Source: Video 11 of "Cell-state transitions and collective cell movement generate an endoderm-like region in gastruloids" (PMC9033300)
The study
The authors grow gastruloids, 3D aggregates of mouse embryonic stem cells, in medium with FGF and Activin. In the standard protocol a pulse of the Wnt agonist Chiron is given from 48 to 72 h after plating. They use live imaging and staining to study how germ-layer regions form in an initially unpatterned aggregate.

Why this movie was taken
It is a rapid two-photon time-lapse of one live gastruloid after the usual pulse window; the caption does not restate the treatment. Left panel: sulforhodamine B (SRB), added to the medium to show cell contours and the space between cells; dead cells and small spots, probably vesicles, also label very strongly. Right panel: E-cadherin-GFP, from a line in which E-cadherin is tagged at its own gene. The colours appear inverted, so darker seems to mean more signal. Printed clock 76.0 to 77.1 h, presumably after plating; the exact frame interval is not given. Scale bar 50 µm.

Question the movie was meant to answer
Where is E-cadherin in the aggregate, and how do the cells carrying it behave relative to their neighbours over about an hour?

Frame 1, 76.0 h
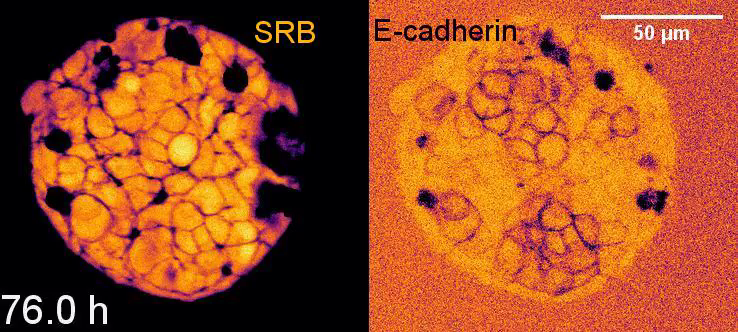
A gastruloid begins as an unpatterned ball of mouse embryonic stem cells, which bind one another mainly through E-cadherin, a calcium-dependent adhesion protein that links membranes across each contact to the actin cortex. A Wnt pulse, together with FGF and Activin, normally pushes many cells toward a mesoderm-like state in which they lose E-cadherin, as in the primitive streak. Cells that keep it can cohere, and differences in adhesion and cortical tension may sort the two populations. The movie asks where the E-cadherin cells sit and whether they stay together while neighbours move.

At 76 h the aggregate, about 113 µm across, is already a mosaic. E-cadherin outlines cells in two main islands, one in the upper interior and one near the lower edge, with a few smaller groups or single outlined cells elsewhere. SRB shows that the intervening territory is full of cells too, so they carry little detectable E-cadherin. Medium-filled gaps open at many cell corners. The dye-filled indentation at the right margin is probably a pile of dead cells rather than a true notch, because the aggregate's faint outline in the E-cadherin channel runs smoothly across it. Other dense bodies around the rim, some of them strong in both channels, are probably dead cells too rather than E-cadherin-rich ones. One frame cannot tell whether the islands are remnants of a once continuous E-cadherin population or cells that have regrouped.

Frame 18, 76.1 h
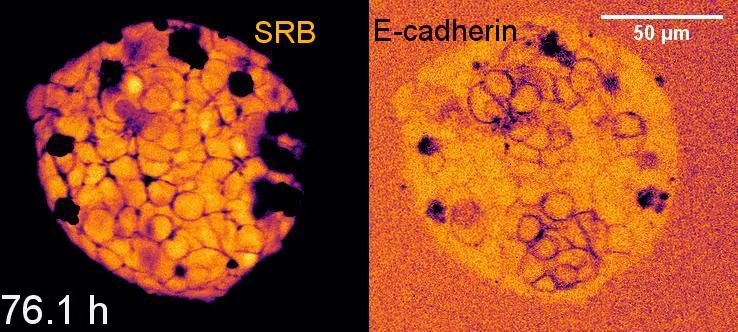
The E-cadherin cells stay grouped over these few minutes. Both main islands keep their places, and the small outlined group near the right side persists, so cohesion outlasts the changes in individual contours. Those contours change in both E-cadherin-positive and E-cadherin-poor territory at once, and the large, smoothly round cell near the centre, which carries an E-cadherin ring and forms the lower end of the upper island, fades over successive images without a furrow or daughters. The aggregate has therefore probably shifted or rotated through the focal plane, and I would not read these changes as division, neighbour exchange or E-cadherin loss.

One cell in the upper island stands out. Its interior takes on SRB, which intact neighbours exclude, faintly at first and then more strongly, while a strong E-cadherin ring surrounds it; the ring then gives way to irregular, strongly labelled material beside it. This fits a dying cell whose membrane has become leaky, perhaps rounding up and breaking apart inside the island. A section moving into an already dead cell could look similar, and SRB bleed-through may exaggerate the E-cadherin clumps.

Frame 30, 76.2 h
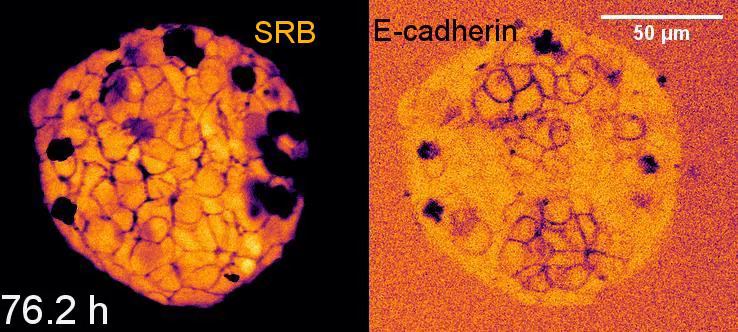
The E-cadherin cells keep their partners while the section changes around and within them. In the upper island a round cell tucked into a larger, curved one, with further cells on the other side, settles into an arrangement that stays recognisable from image to image. The lower island now shows more E-cadherin contacts, several meeting at shared corners. Cell patterns change by a similar amount in E-cadherin-rich and E-cadherin-poor territory, so the E-cadherin-poor neighbours are not visibly more mobile here, and the extra contacts more likely come from drift in depth than from new E-cadherin.

SRB shows the lower island's cells meeting along thin, nearly closed borders, whereas the nearby E-cadherin-poor centre has medium-filled gaps at its corners. Weaker adhesion there could leave cells less tightly apposed, but gaps also occur around the upper island, so the link with E-cadherin is tentative.

The SRB-filled cell persists below the upper core as a smaller, ragged patch, while the clumped E-cadherin signal beside it thins to a band. That fits a dead cell collapsing or breaking up, or one leaving the section; the intact rings beside it suggest damage has not spread.

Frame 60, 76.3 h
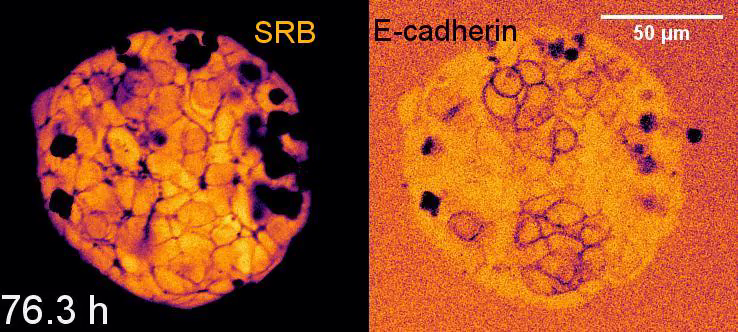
The E-cadherin cells still cohere. In the upper island the same few rounded cells keep broad shared contacts: a round cell stays pressed into a larger curved partner, with two others against them, and none changes neighbours within the section. Below it one outlined cell becomes easier to trace. The lower island stays a connected network although the shapes within it change, so its cells may be deforming or sliding without separating, but changes in depth still limit that reading; one smoothly round cell at its top edge is recognisable throughout. The isolated outlined cell near the right side fades as SRB-rich bodies appear there, most likely leaving the section. At the upper left a strong E-cadherin bar marks one contact, and at the lower left a diffuse patch narrows to a bar and then gives way to a ring, probably one contact or cell seen at changing tilt.

The SRB-filled area below the upper island gives way to small dye-filled fragments and a compact sphere about 7 µm across, which then shrinks. It lacks strong E-cadherin-channel signal, but so do most SRB-filled bodies in this section, so that does not separate a fragment of the leaky dying cell from a vesicle or medium pocket. The neighbouring cells remain outlined and closely packed.

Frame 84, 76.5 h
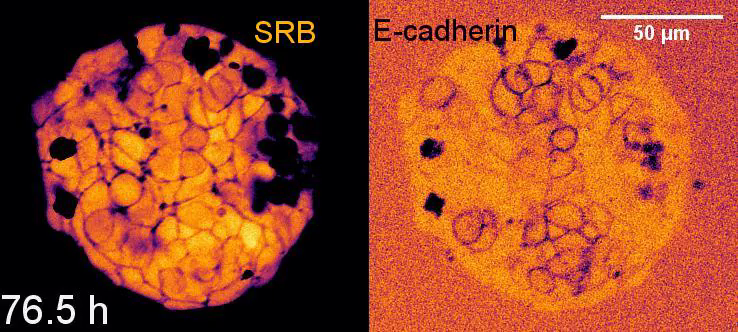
The E-cadherin cells remain in groups, and some that looked solitary prove to have E-cadherin-positive partners. At the upper left the strong E-cadherin bar persists and the rest of the cell's outline comes into view around it, with a fainter partner beyond; the bar is roughly two and a half to three times as bright as that outline. Two apposed membranes account for much of that, and homophilic binding, which stabilises E-cadherin where both cells carry it, or a contact seen edge-on could supply the rest. At the lower left a ring gains an inner one, and to the right of the upper island paired outlines sharpen. The nested outlines probably come from a rounder, tenser cell indenting its partner, though engulfment or a tilted contact could look alike.

Below the upper island, the single outlined cell rounds up and another appears beneath it, with faint borders trailing toward the lower island. The two islands may therefore be less separate in depth than I implied. Drift is still likely, so I would not call this fusion.

The SRB-filled sphere gives way to several smaller ones, then mostly to one beside small spots, which favours vesicles or cell fragments.

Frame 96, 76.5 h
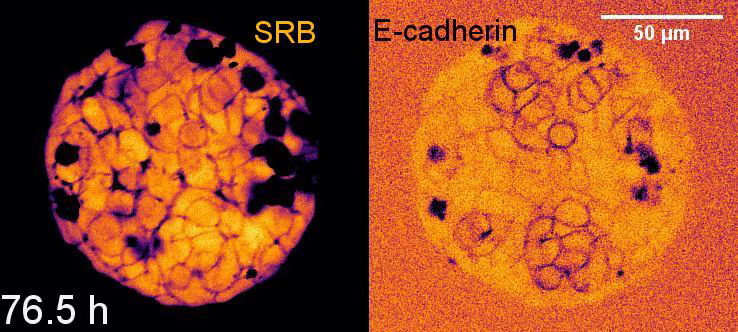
The E-cadherin cells now look like cohesive clusters rather than scattered cells. Below the upper island, E-cadherin contacts appear in the space leading to the formerly solitary round cell, so it now sits at the end of a continuous group. The outlined cell beneath it fades along with the faint borders toward the lower island, which weakens my suggestion that the two islands connect. The lower island resolves into tightly apposed, rounded cells sharing borders, as strong mutual adhesion would produce.

In the lower-left pair, the inner ring gives way to a short, intense E-cadherin bar inside a fainter outline. This favours a tilted shared contact over engulfment, though local junctional enrichment is possible.

Among the E-cadherin-poor cells on the left, SRB shows wider medium-filled gaps, and a prominent round cell disappears. Looser adhesion could allow such gaps, but the whole section changes within minutes, so rotation or depth drift probably explains much of this, including the apparent joining.

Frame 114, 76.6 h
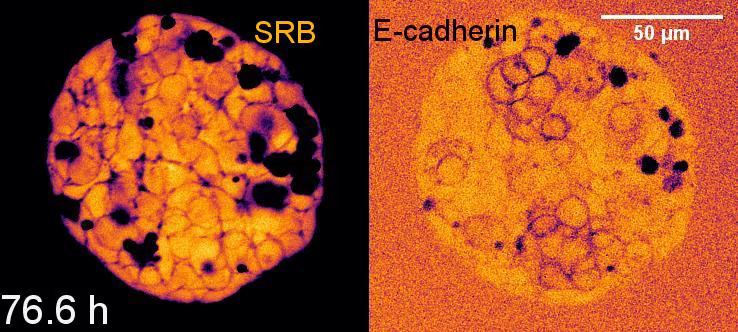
The upper E-cadherin cells remain one cohesive cluster with the same arrangement: a round cell capped by its curved partner, with the others still against them along broad borders. The round cell at the cluster's lower end stays attached while its ring weakens, which supports the joining I described earlier. The paired cells to its right break up into faint specks, most simply by leaving the section, since E-cadherin cells beside them keep their contacts.

In the lower-left pair, the intense bar gives way to a plain ring and then a faint outline, favouring a tilted contact over lasting junctional enrichment. Faint nested outlines appear near the left margin, and a ring among the dead bodies on the right, so small E-cadherin groups lie at other depths too.

A lobed SRB-filled body comes into view beside the lower island, inside the rim and between it and the lower-left pair, so probable dead material also lies deep among the cells. Medium-filled gaps in the E-cadherin-poor centre shrink only slightly, while others open toward the left, so they are transient or local to one depth and weak evidence for looser adhesion. The largest change comes in the last image of the interval, suggesting a shift in depth rather than rapid sorting.

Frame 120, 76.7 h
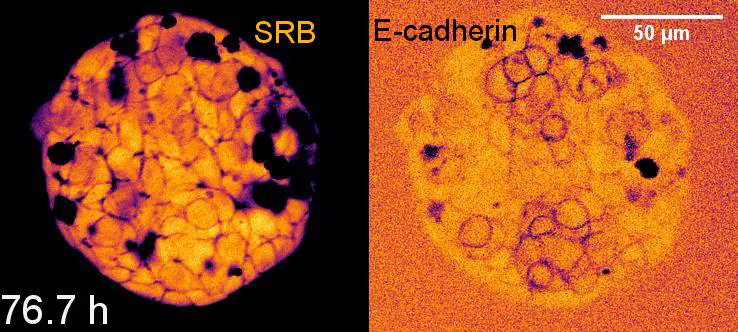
The E-cadherin cells keep their grouping, and a shape difference from their neighbours is now easier to see. At the top of the lower island, one smoothly round E-cadherin cell is also outlined by SRB, with neighbours curving around it, while many E-cadherin-poor cells in the centre are angular or wedge-shaped, with medium at their corners. A round outline of this size, about 11 to 14 µm, has held that place since the start. If it is one cell, it has stayed round for nearly 40 minutes without dividing, so higher cortical tension held in place by adhesion becomes somewhat more likely than a brief rounding for division.

The upper core keeps its broad contacts, but the round cell below it loses its visible link, so the joining I described may be only a contact crossing this depth. Paired outlines return to its right and a full ring reappears at the lower left, supporting depth shifts over E-cadherin loss and regain.

Most SRB-filled bodies along the right margin still lack strong E-cadherin-channel signal, so E-cadherin brightness is not a reliable mark of a dead cell.

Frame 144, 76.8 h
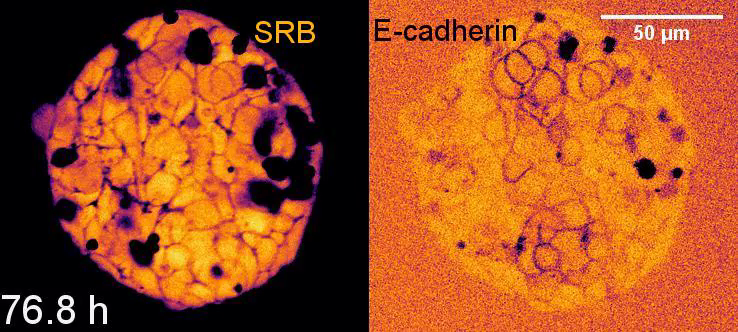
The E-cadherin cells of the upper island hold their partners through another reshuffling of the section. Its rounded core keeps the same broad shared borders throughout. The pair to its right sharpens into two cells meeting along a curved contact that SRB outlines too, so this is a real cell-cell interface. Contacts that last while surrounding contours change are what mutual E-cadherin binding should produce.

Below the core, the round cell fades, and late in the interval a mesh of contacts and a long, tapering E-cadherin outline appear. Not all E-cadherin cells are round, then, which qualifies my shape contrast: tension may differ within the population, or neighbours may be squeezing this cell.

The lower island's large round cell blurs and is lost without visible daughters, so I have no evidence for division. The island stays connected, with strong signal now at a few borders. The lower-left ring also vanishes, and the abrupt late change across both channels again points to depth drift.

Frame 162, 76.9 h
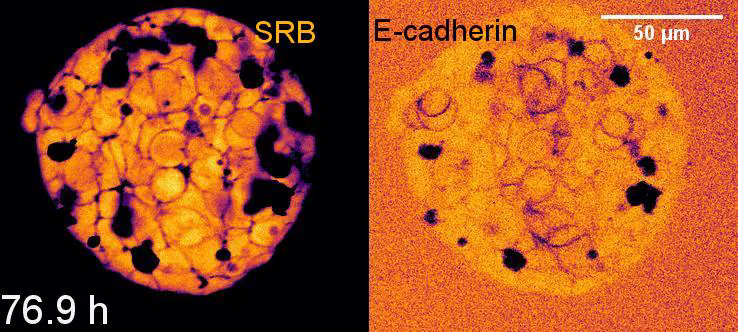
The E-cadherin cells still hold together where they can be followed. The upper core keeps its rounded cells and broad shared borders through most of the interval, then gives way to one larger outline with diffuse signal inside, as if the section now grazes its membranes. E-cadherin loss is unlikely, because SRB contours change with it and other groups sharpen, including the ring on the right and a nested outline beside the bulge at the upper-left margin.

In the E-cadherin-poor centre, a round cell stays smooth beside medium-filled gaps and carries a faint E-cadherin outline, joined late by a similar cell above it. That region therefore contains some weakly positive cells. Tension or preparation for division could round them.

The lower island's compact cells give way to a narrow, lens-shaped contact, through stretching or a different depth. The recording advances in discrete steps, so the abruptness I cited is weak evidence for drift; simultaneous change in both channels is better evidence.

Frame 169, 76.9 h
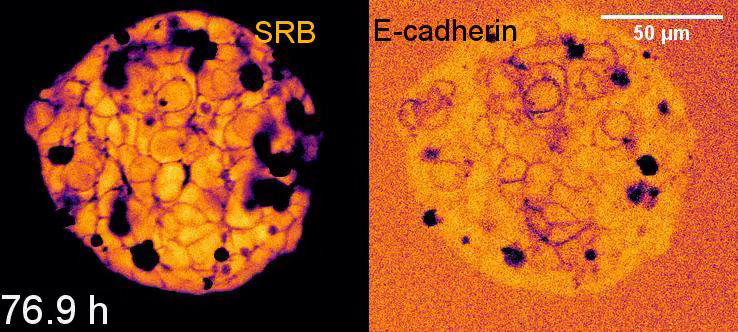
The upper E-cadherin cells have not lost their adhesion protein: a crisp, round E-cadherin ring returns inside a partly surrounding outline, matched by an SRB-bordered cell. This supports my reading that the section had grazed the membranes there. A ring also comes into view at the left margin, inward of a dead body, where faint nested outlines had appeared at 76.6 h; the lower-left pair itself stays out of view. The nested outline at the upper-left margin gives way to thin, irregular loops, so groups at several depths are again crossing the plane.

In the centre, the smooth round cell becomes oval, with a crescent of medium along its right side, and a small neighbour to its left now shows an E-cadherin outline. E-cadherin-positive cells there may therefore form a small group. The oval shape could mean squeezing, early division or an off-centre slice, but I see no furrow or daughters.

The lower island's lens-shaped contact opens into angular, wedge-like outlines around closely packed cells. E-cadherin cells can thus be angular as well as round, further weakening the shape contrast I drew earlier.

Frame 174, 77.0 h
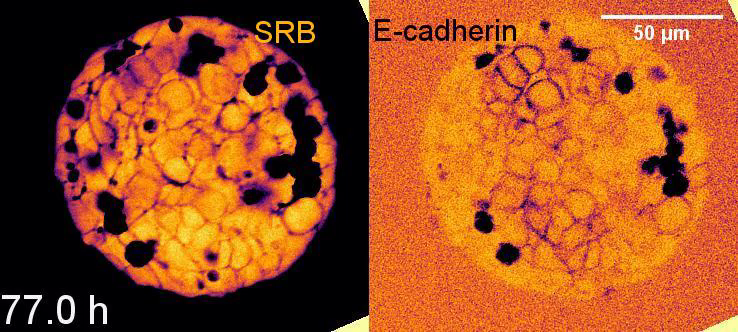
The upper E-cadherin cells come back into view in the arrangement they had before the section grazed past them: a curved cell, a second tucked against it, a third above and the crisp round cell below, joined along broad, flattened contacts. They are probably the same cells, so the cluster has kept its partners rather than grown. Flattened contacts are what mutual E-cadherin binding produces when it spreads a contact against the cortical tension that rounds the free surfaces. In SRB those cells look hazy, perhaps from the dead material beside them.

The lower island is again a mesh of compact, rounded and angular cells. Faint E-cadherin outlines lie between the islands, so weakly positive cells may bridge them, though no continuous strong contacts do.

The whole aggregate has turned. This is the largest single change of the recording, the bulge on the left is gone, the dead bodies are rearranged, the right and left-margin rings have vanished, and the image corners show a corrective rotation of about 24 degrees. The weak outlines between the islands are therefore probably newly exposed rather than newly formed. The central cell's medium crescent now lies beneath it, if it is the same cell; it shows no division.

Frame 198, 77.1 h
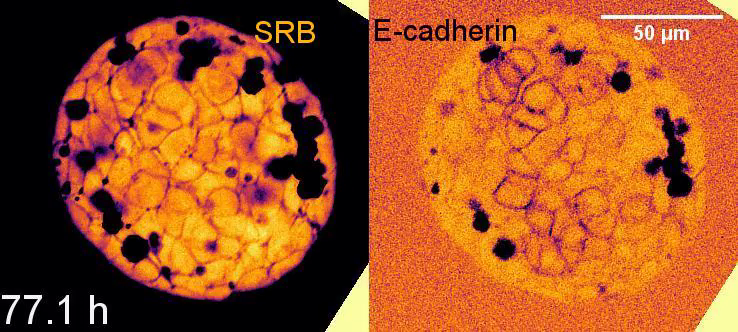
The E-cadherin cells now form a more continuous, mutually attached population in this section than the two islands I first described. The crisp round cell and its upper partners keep their broad contacts throughout. A short, strong contact just below the crisp cell is there from the start of the interval and becomes part of a straight border as the cells around it gain outlines. Further down, faint outlines lead to the lower mesh, where angular cells share borders with rounder ones. This strengthens the idea that weakly positive cells bridge the islands, although some links remain faint.

The population probably did not join within these minutes. The aggregate keeps spinning about the viewing axis, with the corrective rotation growing from about 24 to nearly 60 degrees, and it probably tilts as well: nearby SRB-filled bodies shrink or blur as the new outlines appear, and the large round cell at the lower right margin, which carries its own E-cadherin ring, narrows and is lost among its neighbours. The straight border could follow a division, but I see no furrow.

Over the hour, cohesion is therefore well supported; active sorting, E-cadherin loss and its re-expression are not demonstrated.

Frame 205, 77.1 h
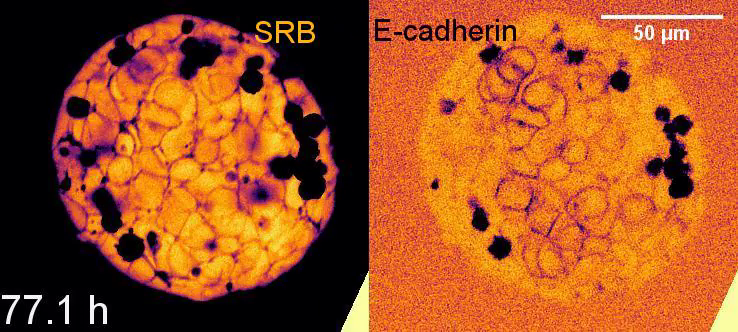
The E-cadherin cells remain one loosely continuous, cohesive population through the last step of the recording, and little changes. The crisp round cell and its two nested upper partners keep their broad, flattened contacts. Between the islands, faintly outlined cells persist with modest changes of shape, so the bridge of weakly positive cells is present in this section too, though it is still broken by gaps.

The straight border below the crisp cell stays about as strong as before and curves slightly, so it is a persistent contact in these last images; nothing shows whether it began as a division plane. In the lower mesh, an angular cell gives way to a rounder outline, and the short, intense bar that already marked one contact persists and tilts, probably a membrane seen edge-on, although local E-cadherin enrichment is possible.

An SRB-filled body in the E-cadherin-poor right interior becomes denser without matching E-cadherin-channel signal. It is probably debris or a vesicle coming into focus, so a small shift in depth explains the step better than rapid remodelling.

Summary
E-cadherin binds like to like across cell contacts and couples to cortical actin, so cells that carry it tend to cohere. Known Wnt-driven, primitive-streak-like transitions lower it and loosen cells, and in another movie of this study the E-cadherin signal falls during the Wnt pulse. At 76.0 h the gastruloid is already a mosaic: two main E-cadherin islands and a few smaller groups lie among cells with little detectable E-cadherin, which SRB shows still fill the aggregate. In the upper island a small set of cells keeps the same arrangement and contacts from 76.2 to 76.8 h, leaves view near 76.9 h, and probably returns in that arrangement at 77.0 h. By 77.1 h E-cadherin cells form a looser, more continuous band from the upper margin to the lower region, although E-cadherin-rich territory covers less of the section than at the start. SRB contours and dead bodies change at the same time, and the aggregate turns sharply at 77.0 h and keeps spinning, so a different section probably explains much of this. Cohesion is supported; active sorting, division and E-cadherin loss or gain are not shown.

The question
Partly answered. The location is clear for the plane imaged: E-cadherin lies mainly at contacts within interior and near-margin clusters, among E-cadherin-poor cells (76.0, 76.3 and 76.7 h). At 76.9 and 77.1 h, faint outlines between the clusters suggest that the boundary is not all-or-none. For behaviour, E-cadherin cells stay grouped and, in the upper core, keep the same neighbours for about 40 minutes or more. Whether E-cadherin-poor cells move faster or exchange neighbours more often remains unresolved: from one image to the next, cell patterns persisted about equally well in the two territories for most of the hour. Poor regions persisted less around 76.8 to 77.0 h, but the section was then changing fastest. Sorting may simply be too slow to see here; mixed aggregates of wild-type and E-cadherin-null stem cells were found sorted after two days (PMC3925315). The final band (77.1 h) could be newly exposed rather than newly assembled.

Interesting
1. Many E-cadherin cells are round, with partners curving around them (76.3, 76.7 and 77.1 h), and a round outline about 12 µm wide holds the top of the lower island for about 40 minutes without dividing. That makes brief mitotic rounding a weaker explanation for it; unequal cortical tension could cause the shape, and tilted contacts or engulfment could mimic it. Confidence: moderate for the shape, low for the cause. Test with fast 3D membrane and chromatin imaging, myosin reporters and laser cuts of contacts.

2. Weakly outlined cells lie between the islands (76.9 and 77.1 h). They could be partway through losing E-cadherin, or strongly positive cells sectioned unfavourably. In mouse embryos mesoderm switches off E-cadherin while endoderm progenitors keep it (PMC8277579), so the islands might be endoderm-like, but no fate marker is shown here. Confidence: low to moderate. Test with volumetric E-cadherin imaging in a line also reporting Brachyury, an early mesoderm marker, and Foxa2, an endoderm marker, and by following single cells.

3. SRB-filled, probably dead bodies cluster at the right margin, but not only at the rim: the share of their area more than 12 µm inside the edge is about 30% at 76.0 h and close to half at 76.9 h, with large bodies beside both islands. In a later movie of another gastruloid, large SRB-filled bodies gather mainly away from the E-cadherin domain. Dying cells may be expelled from cohesive groups, or cells poor in E-cadherin may die more often; here the shift inward could also come from the changing section. Confidence: moderate for the locations, low for the process. Test with a live caspase reporter, tracking dying cells in 3D, with and without caspase inhibition.

